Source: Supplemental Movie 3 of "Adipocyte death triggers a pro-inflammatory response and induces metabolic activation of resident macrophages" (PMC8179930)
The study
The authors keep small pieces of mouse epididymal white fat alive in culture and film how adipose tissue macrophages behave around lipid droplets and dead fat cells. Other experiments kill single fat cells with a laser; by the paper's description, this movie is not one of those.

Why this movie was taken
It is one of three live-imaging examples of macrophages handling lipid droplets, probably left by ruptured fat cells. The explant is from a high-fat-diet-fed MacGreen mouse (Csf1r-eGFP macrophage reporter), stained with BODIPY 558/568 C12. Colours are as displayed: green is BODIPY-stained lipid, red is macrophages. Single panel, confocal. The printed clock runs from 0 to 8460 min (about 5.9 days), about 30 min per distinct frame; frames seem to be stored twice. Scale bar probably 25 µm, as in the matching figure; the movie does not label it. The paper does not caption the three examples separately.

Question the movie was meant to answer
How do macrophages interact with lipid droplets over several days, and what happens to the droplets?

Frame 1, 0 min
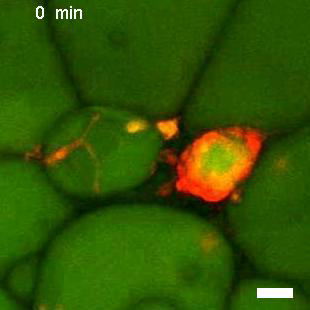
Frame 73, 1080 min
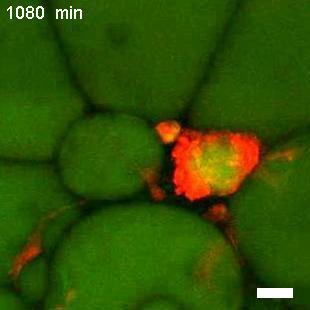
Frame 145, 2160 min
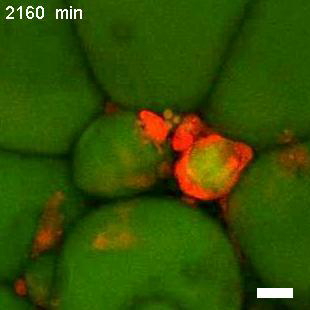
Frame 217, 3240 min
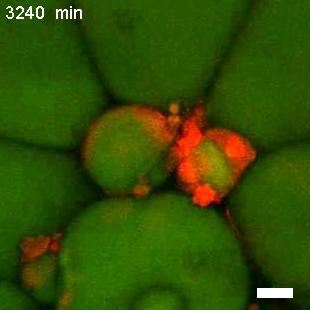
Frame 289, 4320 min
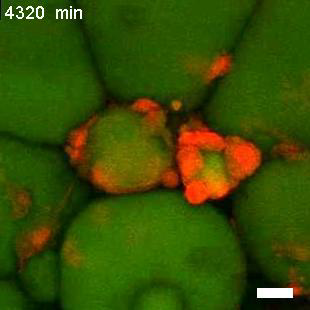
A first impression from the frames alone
A fat cell shrinks for about 2.5 days before macrophages settle on it. Seen: the smaller adipocyte's profile narrows steadily from the first day (roughly 83 x 67 to 65 x 58 µm by 2160 min). Only passing macrophages touch it during that time, and lasting cover starts near 3600 min. The largest neighbour keeps roughly the same width. Known: crowns usually mark adipocytes already dead or dying. Inference: lipid loss or failure may come first and attract macrophages, so the crown would be a late response. Brief scanning contacts (0-240 min and 1680-2160 min) could also have signalled to the cell or detected stress. Slow focal or tissue drift is the main rival, because other round profiles also change over the movie.

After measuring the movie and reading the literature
Fat cell outline narrows before macrophages settle
In one fat cell in one movie the visible outline narrows by about a sixth before macrophages settle on it for good, but macrophages already touch it at the start, the tissue around it moves, and its neighbour narrows too, so the movie cannot show that the cell truly shrinks or that shrinking comes first.

The tests that would settle this cannot be run: there is no z-stack, death marker, macrophage depletion or second suitable cell. The one control available, the large neighbour, goes against the claim. What remains is one cell in one movie; none of the three other movies can test it.

Seen: the fat cell's outline narrows. Two contour methods give a 16-17% fall in profile area by about 1845 min, and an edge measurement gives 14% in width with 3% in height. First-day change exceeds measurement scatter. It comes mainly from the left edge moving in by 22 px. From about 2000 min macrophages lie on the cell and its outline is unreliable, so 2.5 days of steady shrinkage is not supported.

Lasting cover begins near 2000-2100 min, about 34 h, not at 3600. Macrophages drape over the cell in the first few hours. Cover is then low, about 1% of the face from 765 to 1485 min, but 12-24% of the perimeter stays covered on the side of the crowned droplet. Afterwards cover rises and persists. Since narrowing has begun while macrophages are on the cell, it precedes stable attachment, not contact.

The neighbour was not constant: it lost 9.6 px of width against the target's 15.5 (5% against 14%), then largely recovered. Left-hand boundaries and a small sphere moved right by 10-20 px while a mark in the top cell barely moved. One of two internal marks lost a third of its contrast, which suggests some focal change. By inference from sharp macrophages on its face, the plane may cut near the target's cap, where a small focal shift would matter. Against a purely artefactual reading, the target still narrows more than its neighbour, and uniform drift does not fit. Stain brightness relative to the neighbour is steady, so it gives no sign of a failing cell.

Untested: volume loss, death, attraction of macrophages and any causal order.

The paper shows this cell as its example of crown formation. By eye, its time zero lies near 1275 min, so the early narrowing is not shown. Diameters were taken in the last image before each event, and no decrease after contact is reported. The nearest known result is the paper's own laser experiment, in which adipocyte death precedes the crown. What is left as new is a confounded narrowing in one cell: a hint, not a finding. The authors' 40 movies could be searched for more such cells.

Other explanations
1. True lipid loss or failure that attracts macrophages (~25%). For: target-specific excess narrowing; it continues while face cover is ~1% (765-1485 min). Against: it begins at t=0 with macrophages on the cell, 12-24% of the perimeter stays covered, the neighbour narrows too, and green relative to the neighbour is steady at 0.79-0.82, so staining gives no sign of failure.
2. Macrophages cause the loss, by early contact, from the crowned-droplet side or out of plane (~10%). For: early and residual contact. Against: narrowing continues when little cover is visible. Untested.
3. Segmentation error (~5% before 1845 min). Two contours and an edge measure agree. After ~2000 min it is serious.

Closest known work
Nearest, opened: PMC8179930 (source). Same cell and crown formation; in separate laser experiments death precedes the crown (GFP rises from 10 h, plateau by 60 h). Left as new: only a 2D, confounded narrowing of 1 cell before stable cover.
PMC4878183 (opened, keyword passages): macrophages digest dead adipocytes extracellularly; after contact, not before.
PMC5108340 (opened, passages): live loss of BODIPY lipid from apoptotic adipocytes in macrophage co-culture; perilipin falls during induced apoptosis before co-culture. Differs: induced death, cultured cells.
PMC12848297 (opened, passages): explants over 7 days with rising crown density; no single-cell size series found.
PMC11640804 (opened, passages): adipocyte dedifferentiation in the same explant system; no size series found.
PMC10739728 (opened, passages): adipocyte turnover through iNKT cells; no live shrinkage found.
PMC9057063, PMC3229589 (search abstracts only, not opened): crosstalk and crowns around dead adipocytes. That lipolysis can recruit macrophages is background knowledge, not verified here.

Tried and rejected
Doubled frames: rejected, odd and even differences are equal. Uniform xy drift: rejected, left and right features move differently. Contour area after ~2000 min, including a late lipid-core decrease that might challenge the paper's 'no decrease': not used, because the two methods disagree (3462 px² in a check v 6723 px² in a check at ~8310 min) and red overlay hides lipid. Movie 2's crowned cell as a size control: widths too noisy. Edge steepness as a focus test: single-row values too noisy to decide. Dark-mark tracking ended near 5085 min when the mark left the frame.

